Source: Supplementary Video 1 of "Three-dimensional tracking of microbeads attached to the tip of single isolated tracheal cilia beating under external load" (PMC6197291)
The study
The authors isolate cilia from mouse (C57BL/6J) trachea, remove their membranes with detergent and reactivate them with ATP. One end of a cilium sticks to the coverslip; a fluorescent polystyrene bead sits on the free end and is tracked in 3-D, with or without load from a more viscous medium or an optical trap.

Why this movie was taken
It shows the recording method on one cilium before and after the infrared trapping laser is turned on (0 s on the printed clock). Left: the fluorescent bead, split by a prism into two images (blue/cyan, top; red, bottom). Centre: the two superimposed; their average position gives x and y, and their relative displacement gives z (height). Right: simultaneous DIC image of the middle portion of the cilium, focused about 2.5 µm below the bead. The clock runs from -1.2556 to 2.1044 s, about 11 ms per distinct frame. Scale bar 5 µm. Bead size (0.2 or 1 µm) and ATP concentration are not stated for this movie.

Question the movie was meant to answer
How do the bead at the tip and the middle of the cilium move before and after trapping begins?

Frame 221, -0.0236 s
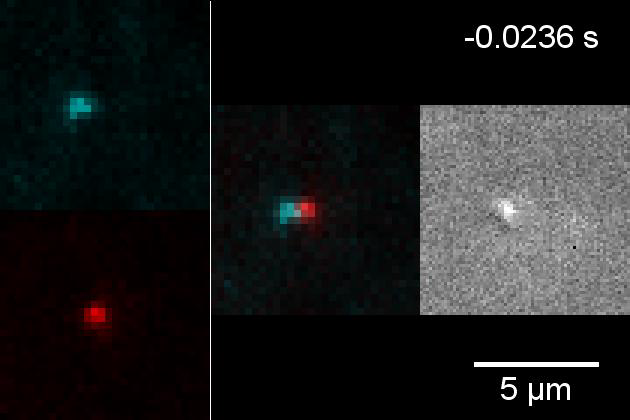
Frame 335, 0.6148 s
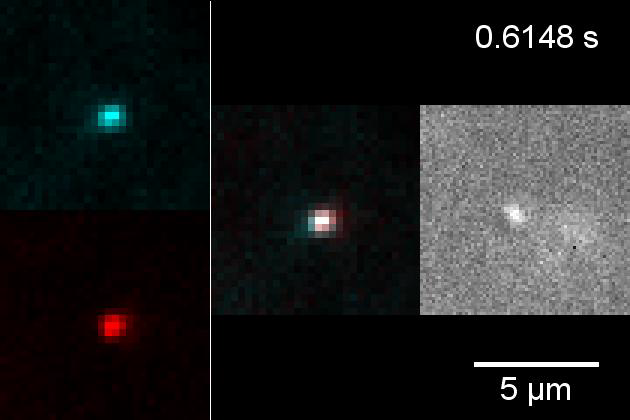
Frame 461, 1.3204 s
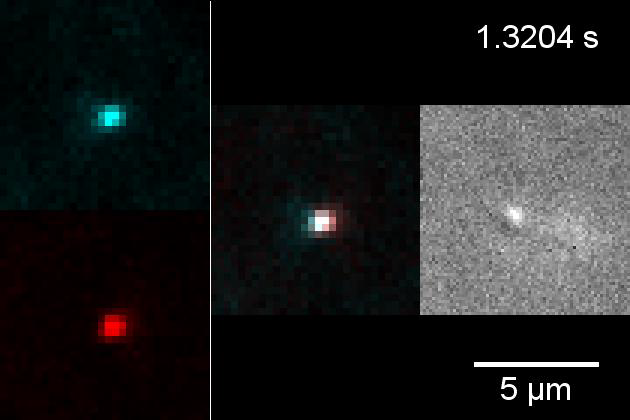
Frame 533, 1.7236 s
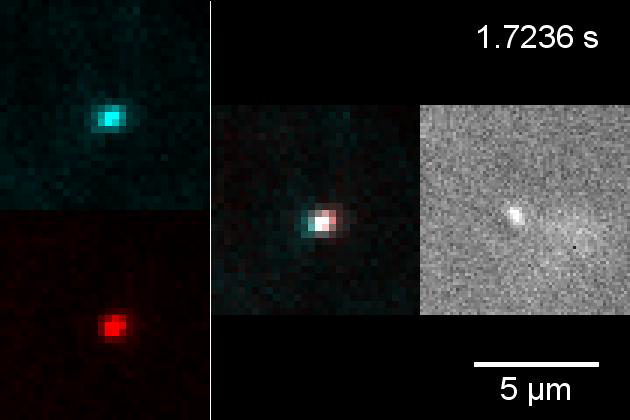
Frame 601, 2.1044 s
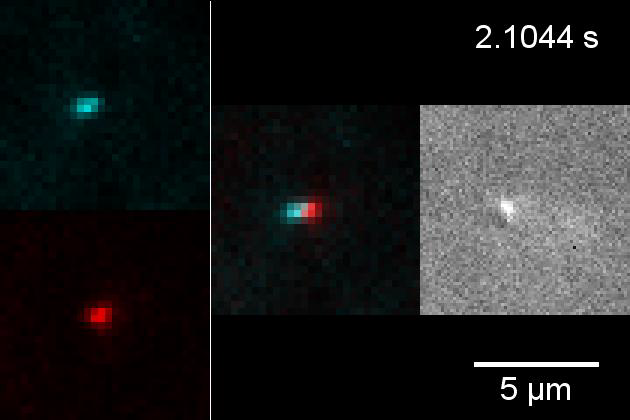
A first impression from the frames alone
Loaded cycle length varies almost entirely in the return-side dwell; the outward excursion lasts nearly the same time each beat. Frames: in the kymograph, read by eye to about ±2 frames, the return-side (drawn-down) intervals last roughly 27, 30, 32, 36, 26, 21 and 33 frames (about 0.12 to 0.20 s). The outward intervals between them stay near 8 to 13 frames (about 45 to 75 ms). Before trapping, the time spent on the return side of the same line also varied (about 21 to 29 frames), against about 17 to 21 on the outward side, but that difference is weak. This refines the notes, which placed the clearest hold at the outward end and then called it variable. Inference: one switch behaves like a fairly deterministic, perhaps mechanical, timer, while leaving the other posture behaves like a variable waiting step, such as one dynein group engaging irregularly at limiting ATP. The beat would then resemble a relaxation oscillator with one variable state rather than two equivalent half-cycles.

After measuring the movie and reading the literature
Uneven beat pauses depend on where you measure
In one laser-trapped mouse airway cilium the beat length varies from cycle to cycle, but the claim that only the pause on one side varies holds in 5 of 9 signal-and-threshold combinations, and most of it is what an off-centre measuring line would give if every beat were simply stretched or shortened as a whole.

What cannot be tested comes first. The trap stayed in one place, ATP was not varied, and there are about seven loaded beats of one cilium. No result here can tell a property of the axonemal switch from a property of the load, and the second movie has no trap.

A beating axoneme switches twice per cycle. The first reader proposed that under load one switch keeps time and the other waits. The kymograph intervals are real: 24-34 file frames on the return side, 8-14 on the outward side. But the line lies near the return end and gives that side three quarters of each cycle. CVs are 0.14 and 0.18. If each beat were one waveform stretched as a whole, this cut would give an SD ratio of 1.2-3.9 and a return-side share of 0.56-0.85; observed are 2.0 and 0.76. The kymograph evidence therefore does not show a one-sided timer.

Tracking gives a mixed answer. Over three signals and three thresholds, the return side varies more in 5 of 9 combinations. At half height it carries 0.97 of the variance in x but 0.45 in the height signal and 0.40 in the mid-portion. Against a null with stretched cycles and measured noise, 9 of 12 statistics are ordinary; x at 50% (p 0.003), x at 75% (0.032) and the DIC half-cycle ratio (0.031) are not. A threshold-free measure, trough-to-peak against peak-to-trough, has the larger SD on the outbound half in 3 of 3 signals, though only DIC exceeds the null. I therefore keep about 25% for a real one-sided effect.

If real, it is not the proposed one. In x, trough, outward ramp and plateau all vary (88±16, 55±14, 56±9 ms); only the return movement is regular (25±2 ms). The ramp carries about as much variance as the trough. A plateau with CV 0.15 is no fixed timer.

My earlier statement that shifting the line reverses the result was too strong: several columns change sign when the last small beat is dropped.

The paper plots trapped traces and describes two phases per cycle but measures no dwell variance; Supplementary Figs S2 and S3 could not be displayed. The nearest opened paper, PMC11312401, already reports variable intervals between beats in unloaded isolated mouse tracheal cilia. What would be new is which half-cycle varies under a trap.

Verdict: cycle jitter seen; exclusive return-side variability mostly a cut-position effect (68%); timer-plus-waiting-step mechanism untested and not supported.

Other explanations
1. Real one-sided variability: the interval from trough to outward peak (waiting plus ramp) varies more than the return half (about 25%). For: half-cycle ratio above 1 in 3 of 3 signals; x 50% p 0.003, x 75% p 0.032, DIC half-cycle p 0.031. Against: 0 of 4 height tests exceed the null; trough CV (0.18) is near plateau CV (0.15) in x; one trap position.

1a. Within rival 1, slow uneven outward ramp under load. For: rise 55±14 ms trapped, 37±1 free, shoulders near 0.2, 0.65, 1.78 s. Against: frame noise of 0.024 µm alone gives roughly 7 ms SD on this slope (my arithmetic).

1b. Within rival 1, the reader's one variable waiting step with a timer on the other side. Against: the plateau is not fixed (CV 0.15 in x; 0.18 in height) and the ramp carries as much variance as the trough in x (0.39, 0.42). Less than 8%.

2. Saturation, prism crosstalk or trap relaxation (under 5%). Masked refit agrees.

3. Quantisation alone (under 5%). One image is 2 file frames, so the outward range of 8-14 covers four distinct values; cycle jitter exceeds this.

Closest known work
Nearest: PMC11312401 (opened), isolated reactivated mouse tracheal cilia without load. Same: demembranated single axonemes with variable intervals between beats (112-584 ms at pH 7.0, 8-72 ms at pH 8.0), and a proposal that all dyneins may be inactive in the interval. Differs: no trap, 2.5 mM ATP plus cAMP, stroke durations averaged per cilium, no comparison of two dwell variances. Left as new, if real: which half-cycle varies when the tip is trapped.

PMC7616081 (opened): Chlamydomonas; waveform noise lowest in recovery strokes and highest at power/recovery transitions. Same: noise unequal over the cycle. Differs: whole cells, no trap.

PMC10310797 (opened): trapped-bead oscillations of axoneme fragments and doublets; step dwell times do not differ between rising and falling phases. Differs: near 66-98 Hz, millisecond dwells.

PMC6197291: source paper, opened.

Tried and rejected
- My first draft said that moving the line six pixels reverses the asymmetry. That compared two cut rules and let the last, small beat count. With one rule, columns 105 and 111 do give outward SD at least as large, but several comparisons (113-117, and narrowly 108 and 111) change sign when that beat is dropped. Claim narrowed.
- Velocity-peak transitions: too coarse at 11.2 ms; peaks jump between shoulders.
- Free-beat height at 75%: broken up by the double peak.
- Free beats in x: return/outward ratio 0.98, 1.48, 1.35 at 25/50/75%, n 3-4; trough SD 16, plateau 12 ms; weakly in the reader's direction, intervals include 1.
- Columns 120-133: low contrast, spurious 2-frame runs.
- Saturation masking, single-colour x: no change of picture.
- Video 2 higher shape components: not interpretable as sides.
- Literature searches for dwell variance in trapped airway cilia found none; open-licence papers only.

